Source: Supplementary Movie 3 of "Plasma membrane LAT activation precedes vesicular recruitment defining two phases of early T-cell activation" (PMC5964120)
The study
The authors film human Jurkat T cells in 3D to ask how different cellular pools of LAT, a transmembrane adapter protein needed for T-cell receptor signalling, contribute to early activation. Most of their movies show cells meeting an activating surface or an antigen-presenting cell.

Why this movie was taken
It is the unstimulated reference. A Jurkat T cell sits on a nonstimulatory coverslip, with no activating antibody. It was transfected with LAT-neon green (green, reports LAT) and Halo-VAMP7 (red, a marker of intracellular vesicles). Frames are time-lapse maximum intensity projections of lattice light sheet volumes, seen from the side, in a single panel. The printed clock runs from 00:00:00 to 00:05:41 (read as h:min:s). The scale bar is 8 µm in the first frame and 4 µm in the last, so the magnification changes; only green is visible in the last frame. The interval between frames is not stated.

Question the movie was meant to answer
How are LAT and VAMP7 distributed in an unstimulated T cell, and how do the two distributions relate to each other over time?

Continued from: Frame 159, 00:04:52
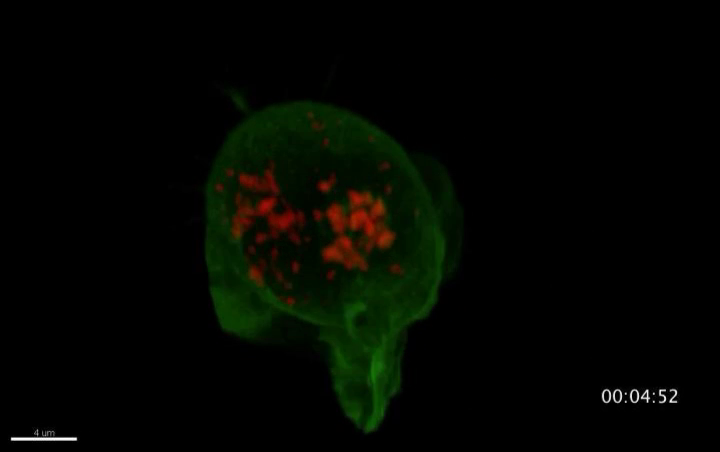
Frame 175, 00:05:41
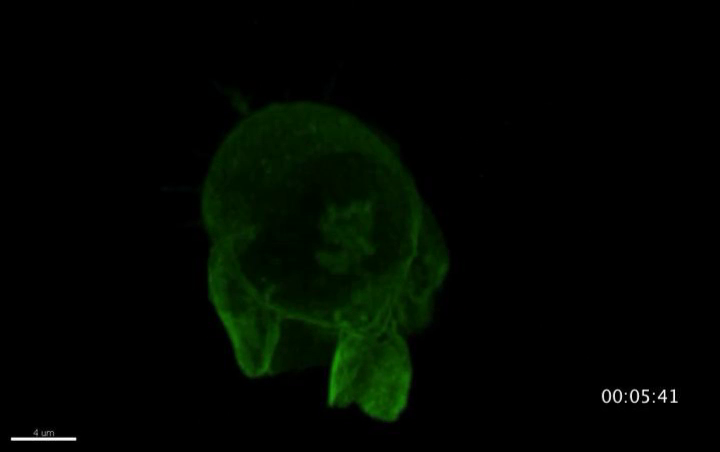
The resting cell shows an internal LAT pool where the compact VAMP7 group lies. At 05:41 VAMP7 stops being displayed while the LAT image stays the same, so the vesicles have not disappeared. LAT had already been emerging over this interval while VAMP7 was shown: the surrounding surface signal kept falling, LAT over the group did not, and it ends about 70% above its surroundings with the group's position and gapped shape. The smooth lobe's vesicles have no such LAT excess. At equal VAMP7 brightness LAT is much weaker there, so bleed-through cannot easily explain the patch, and the two VAMP7 compartments probably differ. The compact group may be recycling endosomes near the centrosome or Golgi, the others perhaps late endosomes. In other work, intracellular LAT lies mainly in recycling compartments and VAMP7 is found on LAT-containing membranes (PMC6599081). Projection cannot tell whether LAT and VAMP7 share vesicles here or only neighbouring membranes.

At the surface, ruffling continues without a trigger. The tail narrows to about 2 µm near its tip by 05:06, then widens to over 4 µm by 05:20 and about 5 µm by 05:27, with LAT-bright edges, consistent with a folded sheet swinging open. The sheet beneath the smooth lobe extends over 2 µm into a pointed, bright-edged flap. No VAMP7 visibly enters either protrusion while it is displayed.

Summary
LAT, a membrane-anchored adapter, and VAMP7, a vesicle SNARE, share this resting Jurkat cell but mostly mark different membranes. While the view rotates at 00:00:00, LAT outlines the surface and its ruffles. VAMP7 vesicles form two internal groups flanking a marker-poor zone, probably nucleus. The compact group in the ruffled lobe has LAT signal across it from the start; the smooth lobe's vesicles do not once ruffles turn away.

From 00:00:24 one lobe keeps ruffling: sheets spread, fold and collapse within seconds, probably driven by actin, which is unlabelled. LAT brightens in folds and dims in open sheets, as expected if surface LAT is carried along rather than newly delivered. Protrusion moves to the underside by 02:10 and beneath the smooth lobe from 03:48. The authors describe the cell as migrating, but here the smooth end stays in place while the ruffled end draws in: the projected outline shrinks by about 40% between 01:06 and 04:52 and the lobes become one rounder body, favouring a single cell. The compact VAMP7 group moves about 5 µm toward the smooth lobe, cutting the distance between groups from nearly 10 to about 6 µm, and no VAMP7 visibly fills the sheets. From about 04:45 LAT stands out within the compact group, and at 05:41, when only VAMP7's display is removed, it remains as a matching patch.

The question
The movie answers this largely. At rest, LAT is mainly at the plasma membrane, with a weaker internal pool, while VAMP7 is confined to internal vesicles. Much apparent overlap is surface membrane projected over vesicles, shown by the rotation for the smooth lobe, and VAMP7 stays out of changing LAT-rich sheets. The exception is the compact group, where LAT and VAMP7 share a region: LAT there barely changes as the surface above thins, ending about 70% above its surroundings. Bleed-through is unlikely, because equally bright VAMP7 vesicles in the smooth lobe show no LAT excess. Whether the two proteins share vesicles is unresolved in projection. Other work describes the internal LAT pool as more abundant than the surface pool (PMC7916135); expressed, tagged LAT here looks mainly surface, which overexpression might favour. A stimulated cell in Supplementary Movie 4 instead concentrates LAT at the coverslip contact while a VAMP7 group approaches it, but one cell of each kind cannot establish what activation changes.

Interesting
1. The two VAMP7 groups differ: only the compact one carries LAT. The stimulated cell in Supplementary Movie 4 also has one VAMP7 group with raised LAT and one without at 00:29. They could be recycling and late endosomes, or the LAT could be in neighbouring Golgi. Confidence is moderate that they differ, low on identity. Test with Rab11, LAMP1 and Golgi markers in single optical planes, with single-label controls.

2. LAT-rimmed rings about 2 µm wide form near the ruffles (02:45–03:59). One shrinks steadily from about 2.1 to 1.2 µm over 35 s and then fills in, as a macropinosome taking surface LAT inward might; the other flattens abruptly, favouring an open cup. Unstimulated T cells are known to do macropinocytosis (PMC6954116). Confidence is low to moderate. Test with fluorescent dextran in the medium and full 3D views.

3. The unstimulated cell ruffles vigorously, then rounds up, and its compact VAMP7 group travels about 5 µm without a trigger, so vesicle-group movement alone need not signal activation. The cause is not shown. Jurkat cells are known to lack PTEN, so high PIP3 may drive Rac; rounding might reflect actomyosin tension and carry the vesicles with it. Contact with the coverslip or illumination could contribute. Test by restoring PTEN, inhibiting PI3K, Rac or myosin II, lowering the light dose, and comparing primary resting T cells.

